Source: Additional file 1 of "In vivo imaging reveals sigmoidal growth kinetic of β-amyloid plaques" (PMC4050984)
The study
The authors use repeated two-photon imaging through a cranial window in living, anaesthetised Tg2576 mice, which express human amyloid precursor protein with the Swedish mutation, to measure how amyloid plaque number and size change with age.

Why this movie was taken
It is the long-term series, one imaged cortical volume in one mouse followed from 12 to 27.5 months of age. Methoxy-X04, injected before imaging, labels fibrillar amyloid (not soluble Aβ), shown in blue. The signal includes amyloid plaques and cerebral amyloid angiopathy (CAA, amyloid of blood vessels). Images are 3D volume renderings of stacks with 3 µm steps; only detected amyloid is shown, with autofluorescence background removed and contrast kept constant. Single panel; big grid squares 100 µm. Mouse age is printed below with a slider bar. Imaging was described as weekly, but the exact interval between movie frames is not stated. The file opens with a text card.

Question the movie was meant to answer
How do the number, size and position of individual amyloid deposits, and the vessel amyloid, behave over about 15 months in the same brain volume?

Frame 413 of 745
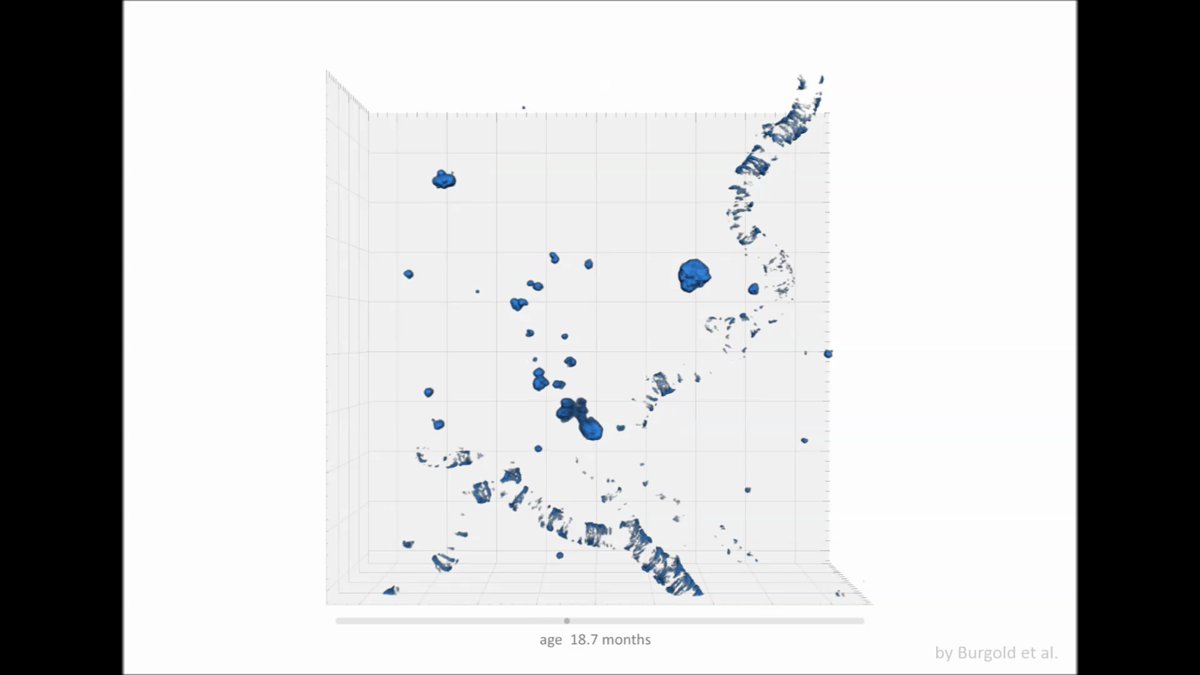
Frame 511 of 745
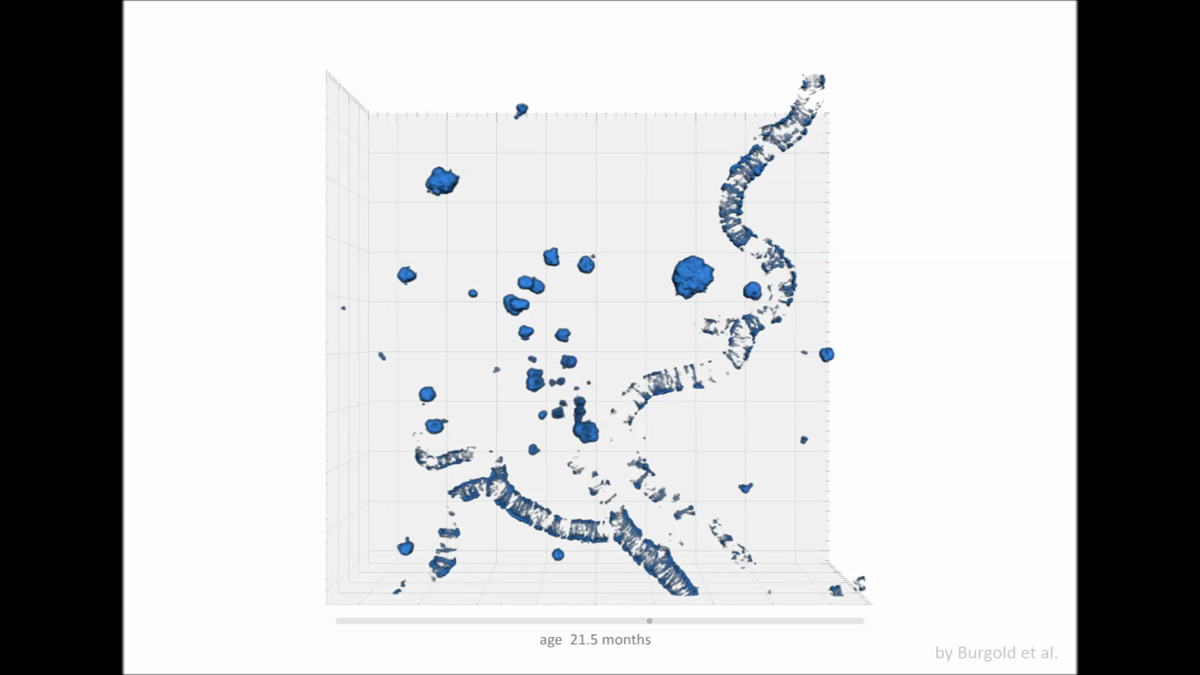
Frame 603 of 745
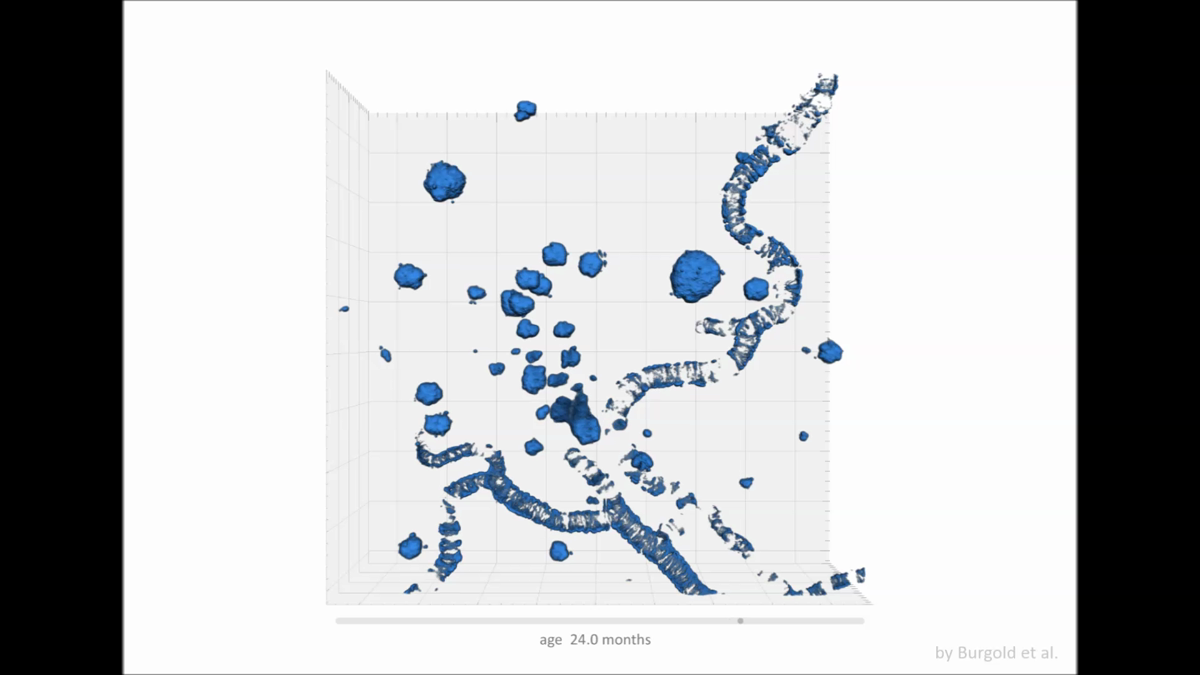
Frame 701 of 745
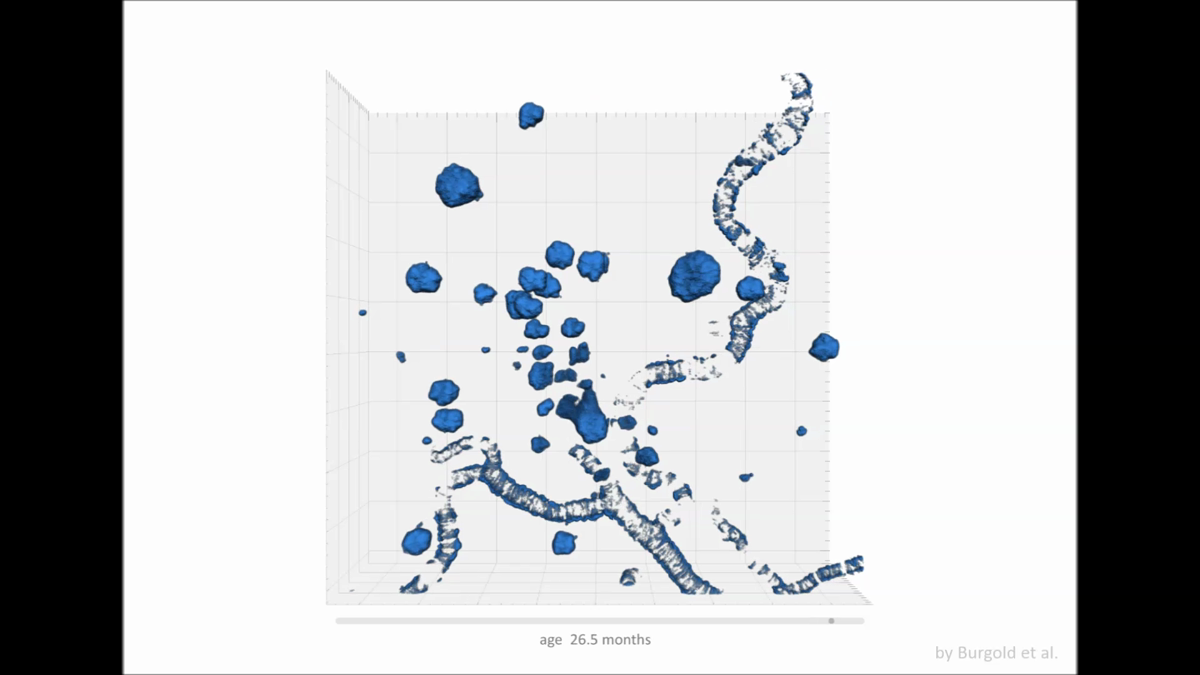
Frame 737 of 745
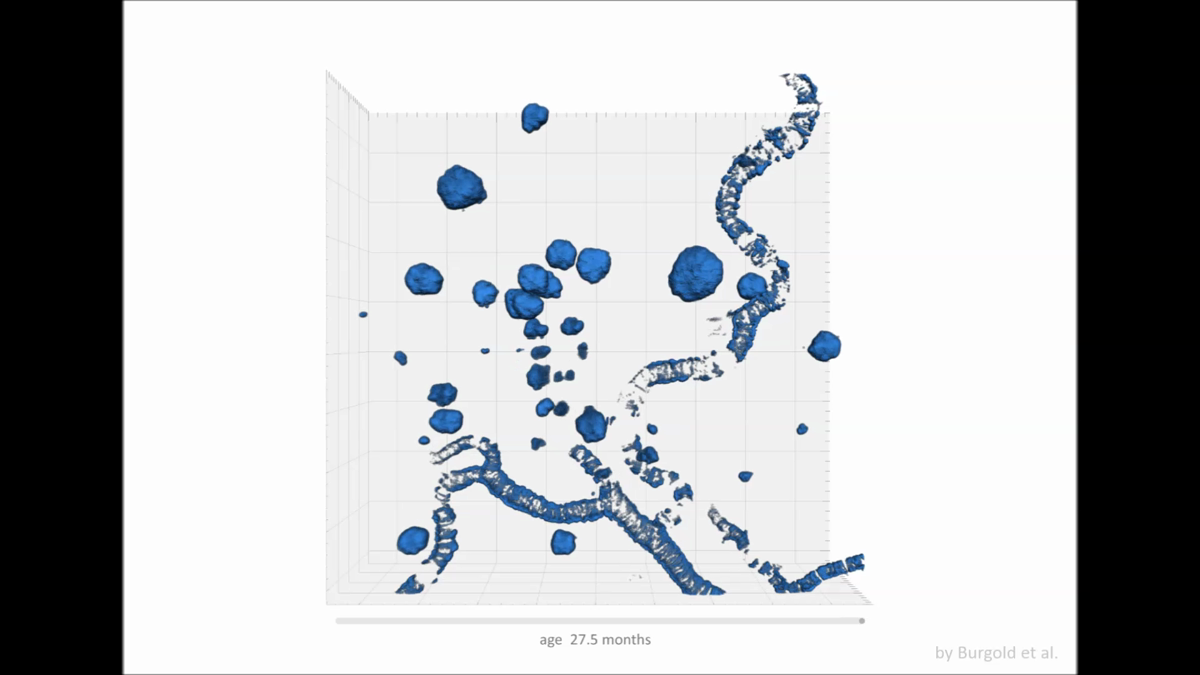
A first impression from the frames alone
The plaque field contracts by roughly 5% late in life, so plaque positions are not strictly fixed. By rough reading of the contact sheets, plaques near opposite margins draw toward the middle between 24.0 and 27.5 months. The upper-left plaque comes about 30 µm closer to the isolated plaque, the right-edge plaque moves slightly inward, and the lowest plaques move slightly up. The isolated plaque, nearer the centre of the view, hardly moves. Before 24 months the distance between the upper-left and isolated plaques changed much less. The outer artery ends also shift inward. This qualifies the notes' claim that positions stay fixed and that only the winding artery moves. Cortical shrinkage or compression under the window is possible. A change of stack depth in a perspective rendering would also pull everything toward the centre and shrink apparent diameters, which could explain part of the slower plaque widening after 24 months.

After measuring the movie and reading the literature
Ageing mouse's plaque field draws together late on
In one very old Alzheimer's-model mouse, amyloid plaques whose spacing had hardly changed for over five months moved about 3.5% closer together on screen between 24 and 27 months, but the movie cannot tell whether the brain tissue deformed or the microscope's scale drifted.

Plaques are often used as fixed landmarks. The first reader thought this mouse's plaque field drew in after 24 months. On screen, it did; why is untested, because raw stacks, scale calibration and a second field are not available.

From 24 to 27 months 14 of 15 cleanly tracked plaques moved inward, and 97 of 99 well-separated pairs came closer, by a median 3.6%. The same measure gave 6 of 14 and 6 of 16 plaques in the two preceding periods, and pair ratios of 0.9995 and 0.9985. The upper-left to isolated distance held at 267-269 px for over five months, then fell to 252.5, about 29 µm. The change built up over about ten sessions and levelled off near 26.3 months at 0.965. The reader's 5% is a little high.

The movie is a perspective view, so deeper tissue would look contracted. That would need 80-90 µm of extra depth. Arteries cut flat by the field edge act as depth marks: most cuts moved by 2 px or less, and one by about 3, where about 9 was expected. This tests vessels, not the plaques themselves. A head tilt should give one direction of strain; both are negative (-4.6% and -2.2%), and adding tilt predicts left-out plaques worse. A jump at the stitching border fits worse than a gradient.

Tissue deformation or scanner drift remain. Favouring tissue: strain differs between x and y, and vessels contracted less than plaques. Against: regional unevenness did not survive testing, uniform zoom explains most of the movement, and an x-y difference can come from a scanner. Small strain (-0.8% on one axis) was already present before 24 months, and deep cluster parts were lost by 27.3 months. I put tissue deformation at about 45%, scan scale or stitching at 30%.

The paper claims precise alignment and reports spacing only as a static number; Figure 1b shows the shift without comment. Its slowing of plaque growth begins at 23.3-23.5 months, before the contraction, so contraction cannot start that slowing; at about 3.5% of diameter it could only trim later values. PatchWarp (PMC9142688) already describes slow position changes across sessions. Most APP mouse lines reportedly lack clear atrophy (PMC4028006), so I do not claim it.

The decisive test is 3D plaque distances in the raw stacks, together with the microscope's scale records.

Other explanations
1. Scan-scale or stitching drift, about 30%. FOR: no calibration reported and 2x2 tiles auto-stitched; uniform zoom fits fairly well. AGAINST: gradual, not a jump; a step at the tile border fits worse than a linear trend (x 3.7 against 2.4 px; y 2.2 against 1.6); x and y differ. Not excluded.
2. Depth offset in the perspective view, about 10%. It needs 80-90 µm and should move the bottom edge cut by about 9 px. Observed 603 region to 737: bottom 595 to 594, lower left 594 to 593, top 75-76 to 74, right 865 to 863; the lower-right bottom cut moved 595 to 592. Limit: this reads edge vessels, not plaques. FOR: deep parts of the central cluster disappear by 27.3 months.
3. Tilt with parallax as sole cause, about 10%. Linear tilt gives a determinant of zero; measured 0.0007-0.0015. A zoom-plus-tilt model predicts left-out plaques worse than zoom alone (3.14 against 2.77 px). It may contribute scatter. The rank test for rigid motion was inconclusive.
4. Growth shifting centroids, about 5%. Plaques also widened strongly at 21.5-24 months while spacing held (isolated 39.3 to 49.5 px).

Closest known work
Nearest: PMC9142688, PatchWarp (opened by passages). Same: it says relative positions in a two-photon field can slowly change across days through tissue deformation or objective angle. Differs: calcium imaging, no directional months-long contraction, no amyloid. What is left as new is only the size, direction and late timing in one aged plaque field.
PMC4028006 (opened by passages): most APP lines lack significant brain atrophy; cortical thinning needed an added mtDNA-mutator mutation. Histology, 12 months. Weighs against simple amyloid-driven atrophy.
PMC3722456 (opened by passages): in vivo plaques, core-to-core distances, close plaques merging; no field-wide contraction in the passages seen.
PMC10912766 (opened by passages): windows fixed before surgery can compress vessels; contraction not measured.
PMC12771024, PMC9687891, PMC12737975: search listing only, not opened.

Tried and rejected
Uniform depth shift: not supported by the edge cuts. Tilt: determinant not zero, and worse prediction of left-out plaques. Tile step: worse than linear. My own claim of regional unevenness: withdrawn, CI includes zero. New vessel entry as proof: weakened, a sideways shift could also do it. Rank test for rigid 3D motion: inconclusive, dominated by one merging plaque; early and late loadings correlated 0.44. Figure 6a as a second viewpoint: same view. Before about 18 months: too few plaques and about 5 px residual, no claim. Vessels as a ruler: weak, they already shifted before 24 months.

